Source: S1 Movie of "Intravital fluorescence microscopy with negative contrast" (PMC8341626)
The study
The authors inject cell-impermeable fluorescent tracers, of the kind routinely used to label blood or lymphatic vessels, into living anaesthetised mice. They image bone marrow and lymph node by two-photon microscopy and ask what the tracer signal can show about the tissue, including cells that carry no label.

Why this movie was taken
It is part of the basic description of dye delivery to the bone marrow. A wild-type C57BL/6 mouse (the one used for Fig 1) has its skull marrow exposed through a skin flap. 70 kDa Texas Red-dextran is injected through a tail-vein catheter while the mouse is on the microscope stage. There is a single panel and a single channel, shown in grayscale: brightness reports where the dextran is, and cells are not labelled. The movie covers 1 to 21 s after injection, acquired at 30 frames per second. The image is 340 x 170 µm (about 0.35 µm per pixel). No clock or scale bar is visible in the frames supplied.

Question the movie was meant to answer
After injection, when and where does dye signal appear in the marrow, and how does its distribution change over the first 20 s or so?

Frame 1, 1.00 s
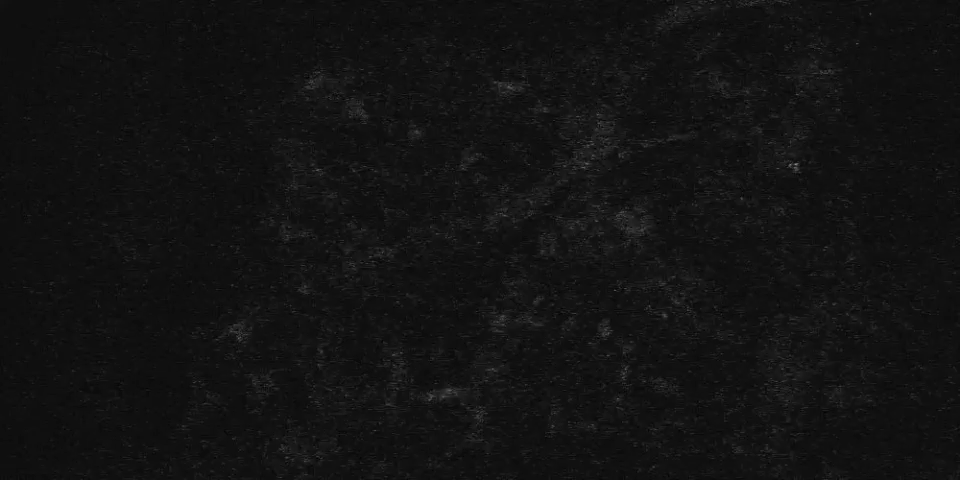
Skull marrow is soft tissue packed into bone cavities, where blood-forming cells crowd around a dense vascular network. Arterioles feed thin capillaries, and these empty into wide, slow-flowing sinusoids that drain to veins. From other work, sinusoid walls are a thin endothelium with an incomplete basement membrane. They let blood cells cross and leak macromolecules more readily than arterioles do.

Dextran of 70 kDa cannot readily enter cells, so at first it should report plasma and later any fluid it leaks into. Unlabelled cells would then stand out as dark shapes. From the tail vein, the dye must pass through the right heart, lungs and left heart before arteries carry it here. The injection therefore tests both the order in which vessels fill and how well their walls hold the tracer.

At 1 s the marrow holds almost no detectable dextran: the recorded frame is nearly black, and no sharply outlined lumen is filled. Brightening reveals scattered cell-sized or larger patches and a faint oblique band with a thin side branch, which is probably a vessel. This weak signal could be tissue autofluorescence, residual dye or the very first tracer; one frame cannot separate them. It serves as a near-baseline for judging arrival.

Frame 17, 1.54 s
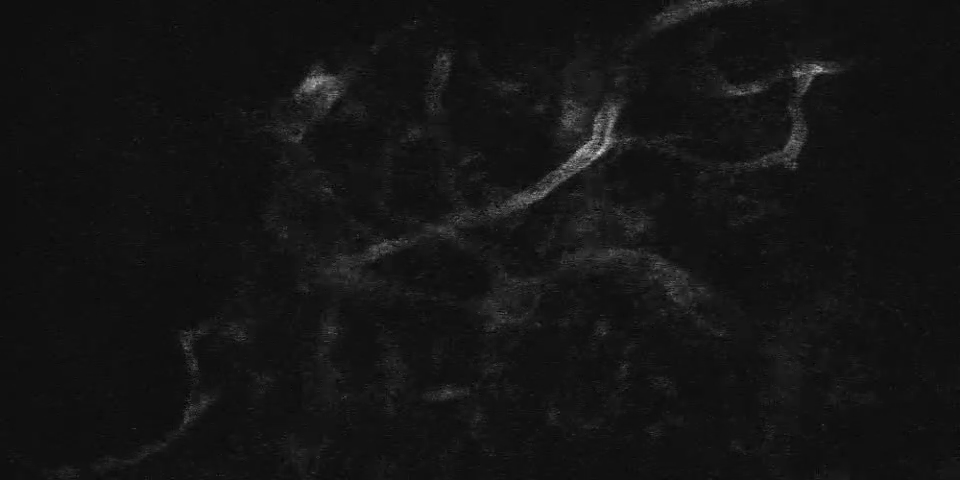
The dextran bolus has reached the marrow, and plasma carries it through the narrow feeding vessels before the wider ones. The oblique band is now clearly a vessel. It brightens from about 1.1 s, first at its bend and then along its length toward the lower left, which suggests flow in that direction. Its early filling and calibre of roughly 5–8 µm fit an arteriole (in mouse marrow these average about 6 µm, against about 20 µm for sinusoids; PMC7156750), though nothing here labels its wall.

By about 1.4 s, thin, capillary-like segments fill on both flanks. The loop on the right brightens before its fine link to the arteriole is continuous, so it probably has another feed. A broader curved channel below becomes distinct only around 1.4–1.5 s and remains dimmer, as expected for a sinusoid receiving dye later and diluting it with unlabelled blood; lying out of focus could also dim it.

The dextran still follows vessel-shaped paths, and the spaces between stay dark, so no leakage is evident yet.

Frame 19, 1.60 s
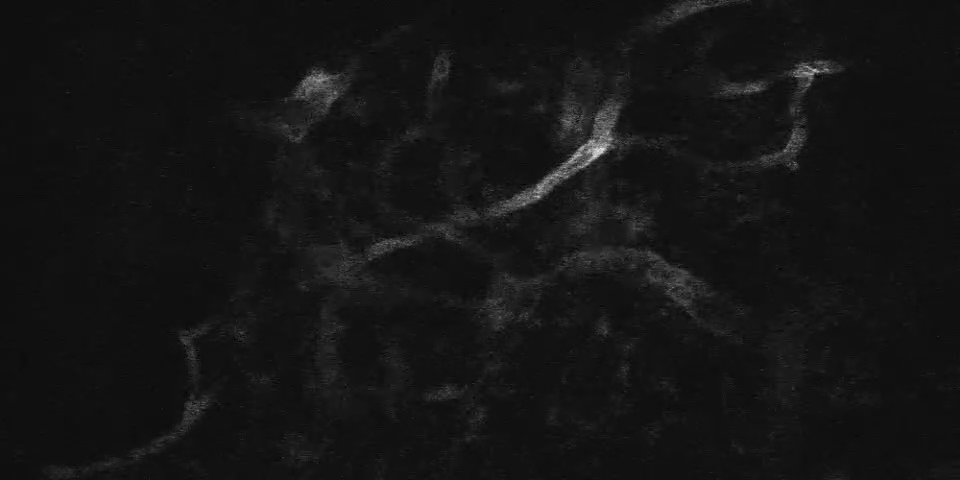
Red cells are probably now shaping the dextran signal inside the arteriole. At 1.54 s a thin dark streak ran along the middle of the lumen, between two bright margins. By 1.60 s the limb above the bend has filled more evenly, while a short dark streak remains just below it. Red cells exclude dextran, and in other small vessels they crowd toward the axis and leave a plasma-rich layer along the wall. Late arrival of dye in the core is a less likely cause, because flow is normally fastest there. Plasma streams that have not yet mixed, or noise, could still contribute, and no single cell can be followed at this frame rate.

Elsewhere, 60 ms brings little change. The broad, probably sinusoidal channel stays dimmer than the arteriole, and its slight variation is within frame-to-frame flicker. The marrow between vessels remains dark, so leakage is still not detectable.

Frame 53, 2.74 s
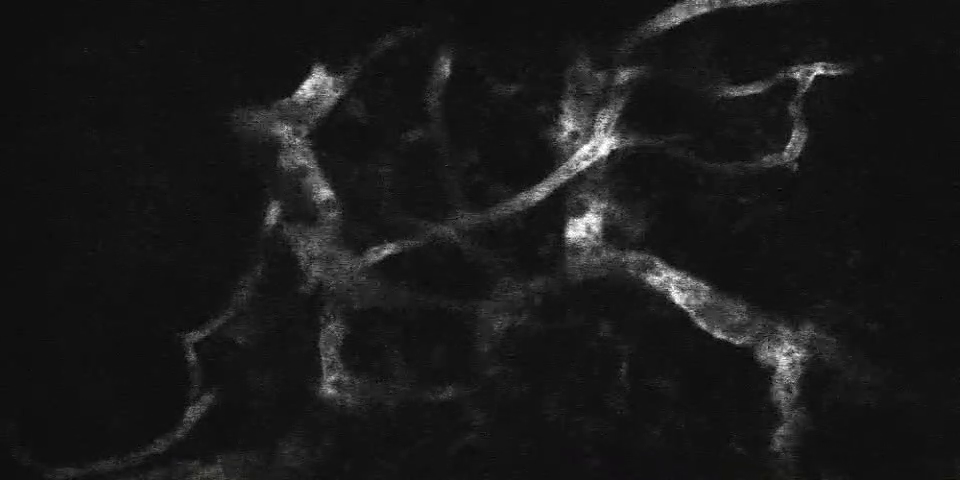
The dextran is now passing into the wide, probably sinusoidal, vessels, half a second to a second after it filled the arteriole. The arteriole rises by about another third to a half, mostly before 2.1 s, whereas the broad channel more than doubles and comes to rival it. Signal advances along that channel and then down the limb from its far end, clearly by 2.2 s and strongly by 2.5 s, so it drains that way. The front moves at roughly 0.2 mm/s, within the 0.1–0.3 mm/s reported for red cells in marrow sinusoids (PMC7156750).

On the opposite side, a second wide vessel fills from where the arteriole's far end meets it: the lower part and the branch below brighten by about 1.8 s, and the upper part only at about 2.4 s. The arteriole therefore probably empties into it. Its topmost part lights early on its own, so another inlet is likely there. Farther along at the lower left, a wide vessel begins to show faintly from about 2.5 s.

The broad channel fills unevenly: a bright band follows its lower wall beside a duller stream. In slow laminar flow, dye-rich and dye-poor blood from different tributaries can run side by side with little mixing. The compact bright segment between arteriole and channel is probably a tributary crossing the focal plane. A cell-sized dark notch persists in it from about 2 s, perhaps a stationary cell or a fold of its wall.

The marrow between vessels stays dark, so leakage remains undetectable.

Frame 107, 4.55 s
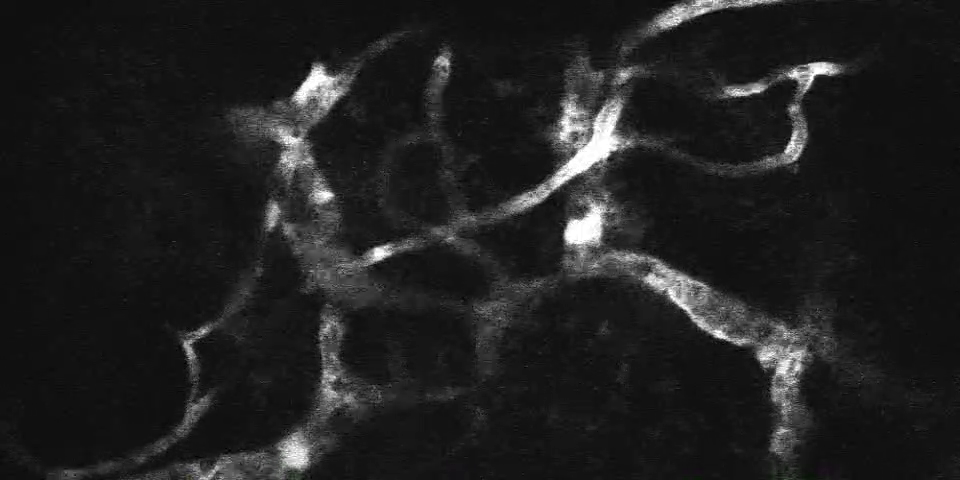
A fresh pulse of dextran-rich plasma appears to be entering from the arterial side while the sinusoids are still filling from the first. The arteriole rises only slowly until about 4.2 s, then by 4.55 s it brightens sharply from the bend downstream, as do the capillary loop and the mottled patch beside the bend. The broad sinusoid hardly changes, which argues against a global imaging gain. The cause could be continued injection or early recirculation.

Slower vessels continue to catch up. The wide vessel at the lower left keeps filling, and from about 3.0 s a bright spot grows at its end, probably another inlet or a vessel turning through the focal plane. The suspected tributary intensifies until it nears the display's ceiling, and its notch keeps its place, favouring a wall fold or adherent cell over passing blood cells. In the broad sinusoid, the bright wall-side stream persists while its mottling shifts, consistent with poorly mixed plasma and moving blood cells. The faint ring of fine vessels, just traceable in the first wave, also becomes clearer, but the surrounding marrow remains dark, with no detectable leakage.

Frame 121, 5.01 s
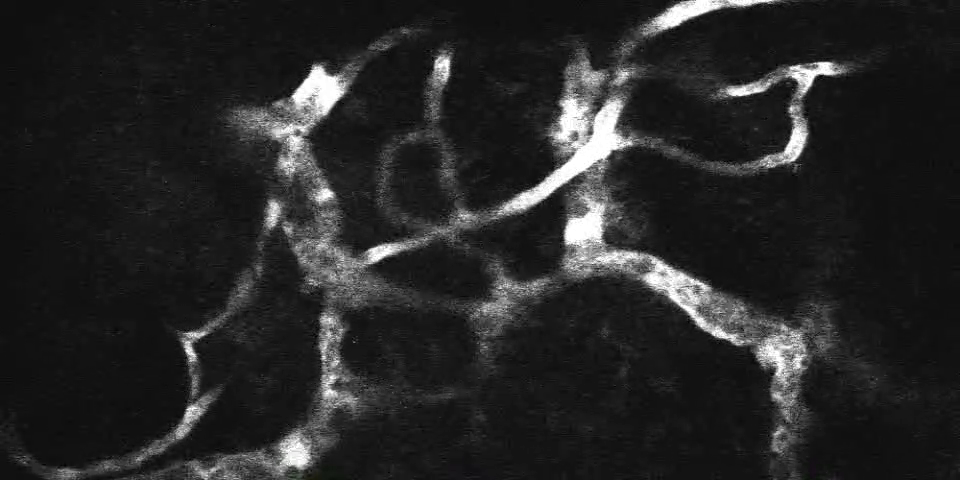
The second wave of dextran is now crossing from the arterial side into the first sinusoidal segments. The arteriole stays bright and climbs a little further, the capillary loop gains strongly, and the mottled patch beside the arteriole's bend follows. From about 4.8 s the broad sinusoid brightens next to its tributary, while its far end and descending limb have barely changed by 5.0 s. Dextran-rich plasma is therefore still arriving and moving downstream, though continued injection and early recirculation remain indistinguishable.

The dye is also filling slower side paths. The fine ring and the dim links between the arteriole's far end and the broad sinusoid become easier to trace. A wide, faint column now joins the mottled patch beside the arteriole's bend to the bright tributary below. They are probably one sinusoid passing above or below the arteriole, and its notch has not moved.

Small dark spots, a few micrometres across, shift within the broad sinusoid, fitting blood cells that exclude dextran; the frame rate is too slow to track them individually. The marrow spaces stay dark, with no detectable leakage.

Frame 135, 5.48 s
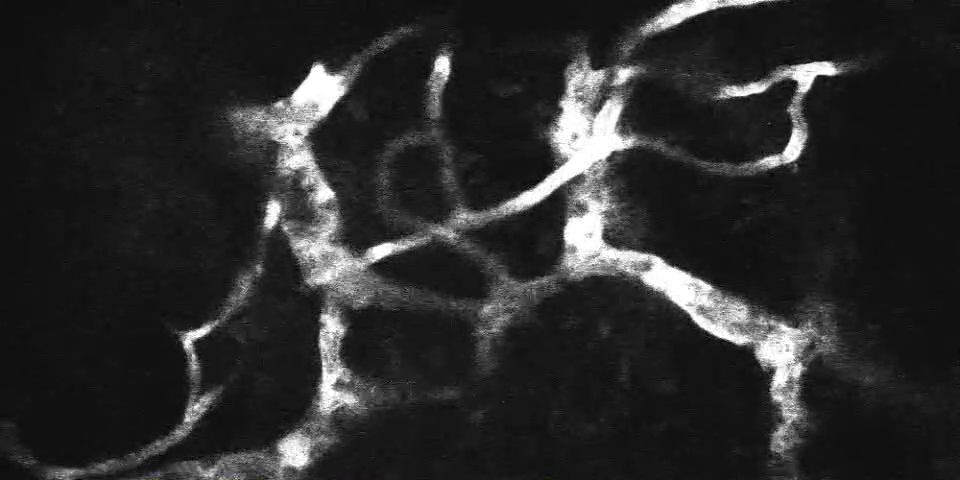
The second wave of dextran is now sweeping through the sinusoids. The arteriole gains little, though its bend is close to the display's ceiling. In the broad sinusoid the upstream part is already bright, and the front runs on to the far end and down the descending limb, both clearly stronger by 5.4–5.5 s; the wall-side bright stream widens across the lumen. The front advances at roughly 0.1 mm/s, again the pace expected of sinusoidal flow. The wide vessel beyond the arteriole's far end fills as it did the first time: its lower part and the branch below brighten at about 5.0–5.2 s, and its upper part at 5.4–5.5 s. This repeat supports the arteriole as its inlet, and the staggered gain argues against a global imaging change.

That second vessel still fills unevenly. A bright spot keeps its place on its wall beside a persistently darker patch, probably a small dye-rich inlet next to slower or dye-poor blood.

In the bright tributary, small dark spots now appear inside the lumen, one staying near the middle from about 5.2 to 5.3 s. Slow or briefly held blood cells are likely, so the earlier notch need not be a wall fold. Dark streaks also return in the arteriole above its bend, consistent with red cells. The marrow spaces show no clear leakage.

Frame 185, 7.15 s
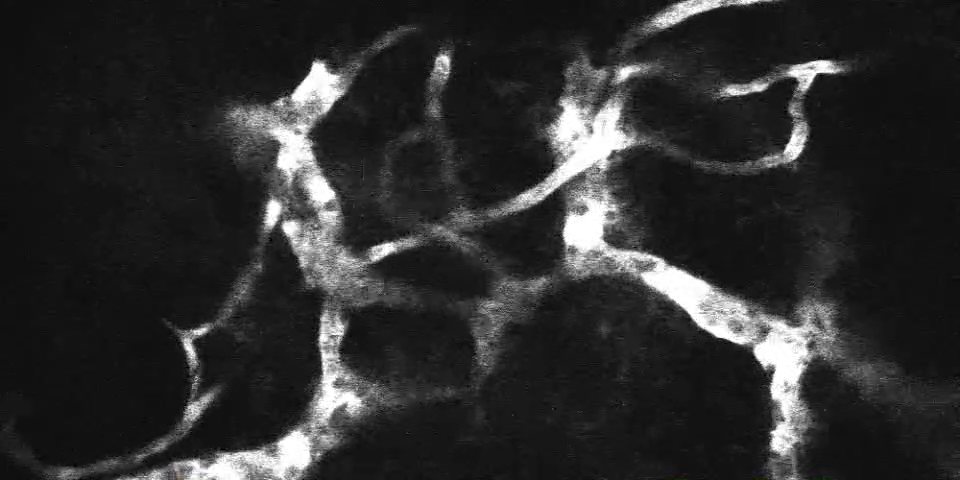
The dextran is shifting from the feeding side into the draining side of the marrow circulation. The arteriole fades modestly downstream of its bend, and the fine ring and other thin branches dim unevenly, mostly after about 6.3 s, whereas the sinusoids hold or gain signal. The peak of the second wave has probably passed the narrow vessels; a slight focus shift could contribute to their fading.

In the wide vessel beyond the arteriole, the upper wall-side stream intensifies by 6.05 s, then stays bright beside the dark patch. The sinusoid at the lower left also fills, patchily at first and strongly by 7.15 s. Slow, poorly mixed inflow explains this better than uniform filling. A narrow dark band across the bright stream persists from about 6.05 s, suggesting a slow or adherent blood cell, or a wall fold.

Beyond the broad sinusoid's far end, a hazy column strengthens through the interval. It rises with the wave and follows a vessel-like path, which favours an out-of-focus sinusoid over leakage. Beside the tributary, however, a ragged fringe with small dark gaps is emerging by about 7 s. Dextran may be starting to seep between unlabelled cells there, although a sinusoid edge lying out of focus could look similar. Most other marrow spaces remain dark.

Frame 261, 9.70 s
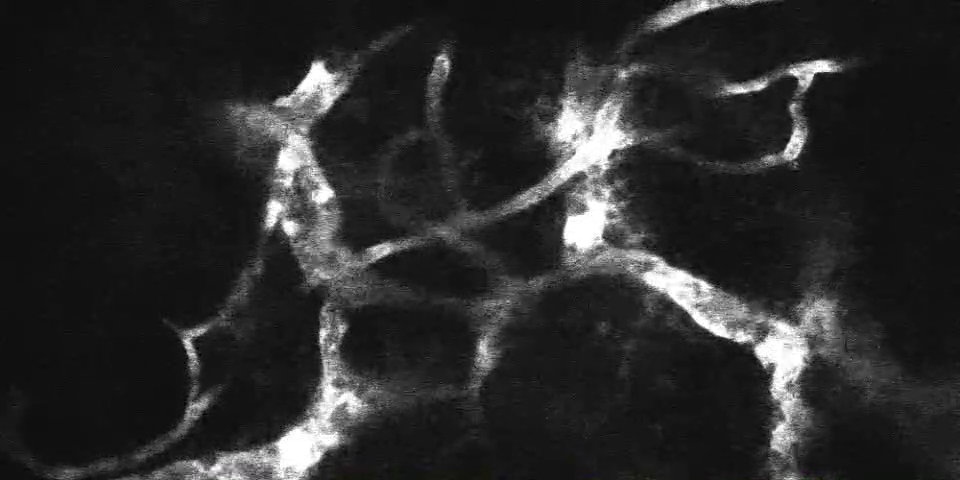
The dextran peak is now washing out of the wide vessels, after the narrow feeders began to fade. The broad sinusoid's bright stream dulls and becomes mottled, mainly after about 8.4 s, and the wide vessel beyond the arteriole loses much of its wall-side stream. Blood arriving with less dextran, as the bolus mixes into the whole circulation, probably displaces the richer plasma.

Washout is uneven. Compact bright spots persist along that second vessel's wall, fitting dye-rich inlets or slow plasma pockets. The tributary also stays bright, but at the display's ceiling, so a modest fall there would be hidden. The short link between the two wide vessels still fills in its lower part, from about 8 s, as its upper part stays dim, which suggests very slow flow there.

Tracer is also appearing outside the sharp lumens. The ragged fringe beside the tributary extends, a small mesh with dark gaps grows on the other side of the arteriole's bend, and faint signal begins just below the broad sinusoid. Because these gain while the vessels fade, early leakage between unlabelled cells becomes the better reading, though out-of-focus sinusoids remain possible. Most marrow spaces stay dark, so no widespread leakage is evident.

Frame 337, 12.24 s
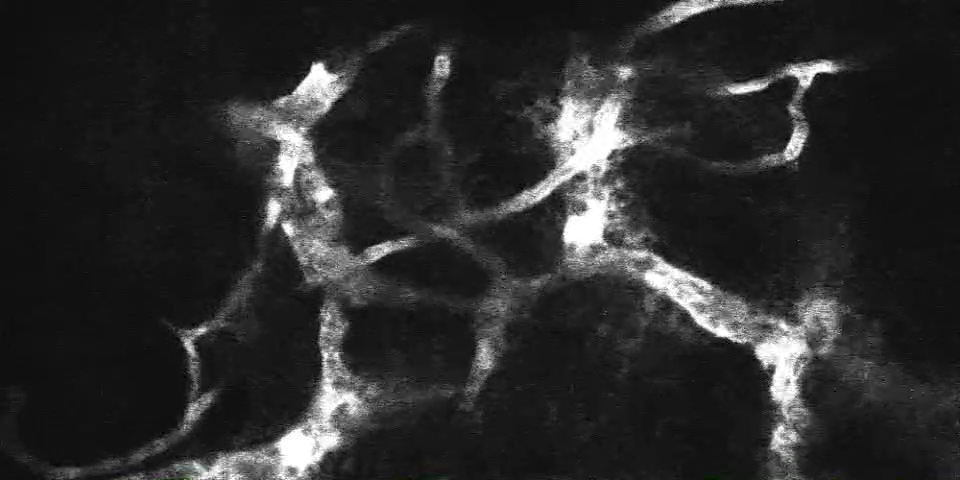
The marrow circulation is settling towards a plateau, as dextran mixes through the blood and arriving plasma comes closer in concentration to the plasma already here. The large swings of the first 10 s are gone. The arteriole and sinusoids change little beyond flicker, although the wide vessel beyond the arteriole stays patchy. In the broad sinusoid, the bright lower wall-side stream persists while small dark spots rearrange upstream, fitting blood cells passing through poorly mixed plasma. The short link between the two wide vessels is an exception: its lower part keeps filling, as slow flow would allow.

Outside the vessels, the tracer keeps advancing. The fringe beside the tributary now resolves into a honeycomb: rounded dark gaps, roughly 5–6 µm across, outlined by dextran. It extends a little farther from the vessel, and similar mesh grows on the other side of the arteriole's bend, below the broad sinusoid and beside the lower-left sinusoid. The gaps hold roughly in place over about 2 s, unlike the shifting spots in the sinusoid. A spreading signal around fixed gaps, while the vessels stay level, is what dextran leaking around unlabelled resident cells would give. Slow or packed blood cells remain possible, because no wall is labelled, and most marrow spaces remain dark.

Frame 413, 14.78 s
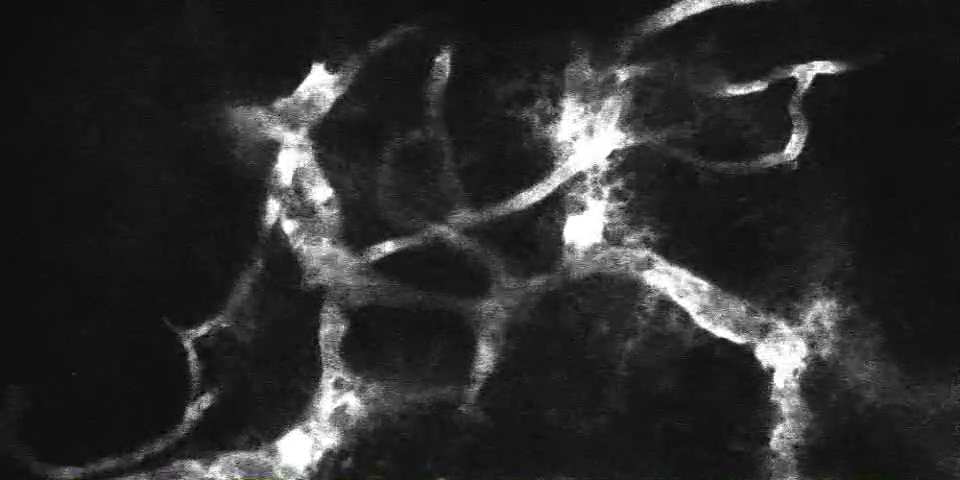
The vessels are holding near their plateau, while dextran probably seeps into the marrow beside several of them. The arteriole and sinusoids vary only within flicker. The arteriole's far end and the fine ring brighten and dim without a lasting trend, perhaps from small focus shifts or passing red cells.

The slower change is outside the sharp lumens. The honeycomb beside the tributary and the arteriole's bend keeps its rounded dark gaps while its outer edge extends. Wispy mesh below the broad sinusoid and beside the lower-left sinusoid also becomes more extensive, and faint mesh starts inside the capillary loop. Past the broad sinusoid's far end, the loop-like outline of 12.24 s turns more ragged, which could be leakage at its rim. The haze beyond it has held level like the vessels, so an out-of-focus sinusoid still explains that part. Persistent gaps fit resident marrow cells better than flowing blood. Because most marrow spaces remain dark, any leakage is local.

In the wide vessel beyond the arteriole, the bright spots and dark patch keep their places, suggesting stable flow streams or slow pockets.

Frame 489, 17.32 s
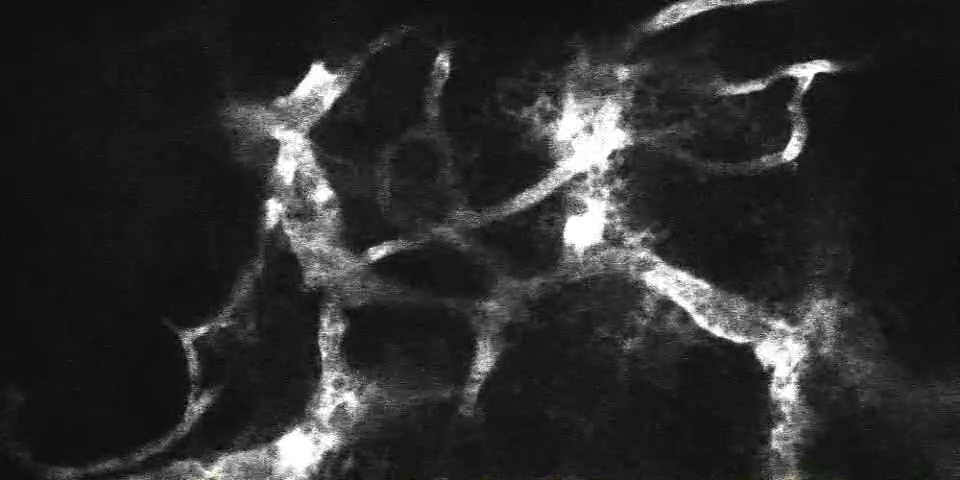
The dextran is probably still seeping from several vessels into the marrow while plasma levels stay near plateau. Beside the arteriole's bend, tracer outlines more rounded dark gaps on the side away from the capillary loop, and the fainter mesh on the loop side becomes visible across much of the loop. The wispy mesh below the broad sinusoid, already present, thickens and gains a bright strand. The vessels themselves show no matching rise, so leakage around unlabelled cells fits better than a new dye pulse, although a slight focus shift could contribute. Most marrow spaces remain dark, so the spread is still local.

In the wide vessel beyond the arteriole, the long-lasting dark patch and the bright spot beside it persist. The patch looks paler or sharper from frame to frame without a lasting change, as expected if slow or crowded blood cells shift within a stable, dye-poor pocket. The arteriole's far end and the fine ring merely fluctuate.

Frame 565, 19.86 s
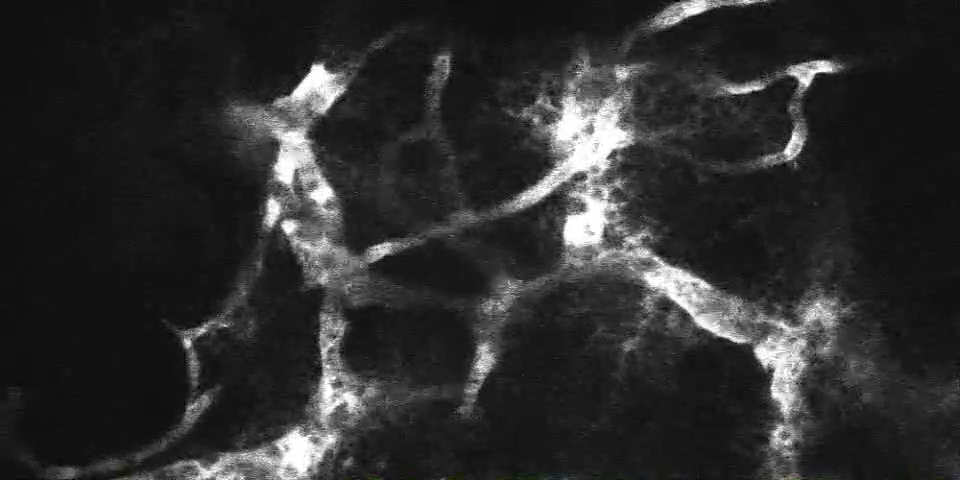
The marrow circulation stays near its plateau, with dextran retained in most vessels while it goes on collecting outside several of them. On both sides of the arteriole's bend and below the broad sinusoid, the mesh keeps its rounded dark gaps and extends slightly farther into the marrow; inside the capillary loop it now covers noticeably more tissue. The vessels do not brighten with it. Slow, continuing leakage around unlabelled resident cells fits this best, although no wall is labelled. Most marrow spaces remain dark.

In the wide vessel beyond the arteriole, the dark patch persists beside its bright spot, varying only from frame to frame, which fits blood-cell crowding or shifting flow streams. The fine ring and nearby links also fade and return without a trend, as small focus shifts or passing red cells would produce.

In the limb descending toward the marrow between the two wide vessels, narrow dark cross-bands change between frames, consistent with passing red cells, and its lower tip is still slowly filling.

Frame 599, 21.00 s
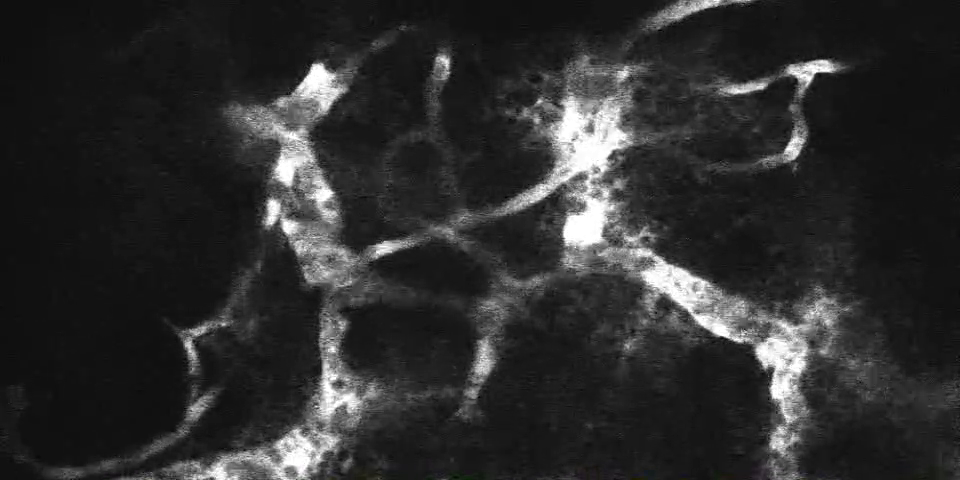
By 21 s the marrow circulation is still near its plateau, with dextran outlining both flowing blood and, probably, some tissue next to several vessels. Over this last second little changes. The branch crossing from the arteriole toward the broad sinusoid, the fine ring and the nearby descending limb only flicker, as passing red cells or tiny focus shifts would produce.

Small dark spots keep rearranging in the broad sinusoid, fitting blood cells in slow plasma. Beside the arteriole's bend, the rounded gaps persist; a further advance of the mesh cannot be resolved in so short a time. Tracer around unlabelled resident cells remains the likeliest reading.

Over the whole movie, dextran reached the arteriole near 1.1 s and filled the sinusoids over the following seconds, in two waves, then levelled off in the vessels by about 12 s. From about 7 s the mesh outside them kept growing, reaching roughly 8–14 µm from the vessel edges beside the arteriole's bend. The leakage stayed local, and most marrow spaces remain dark.

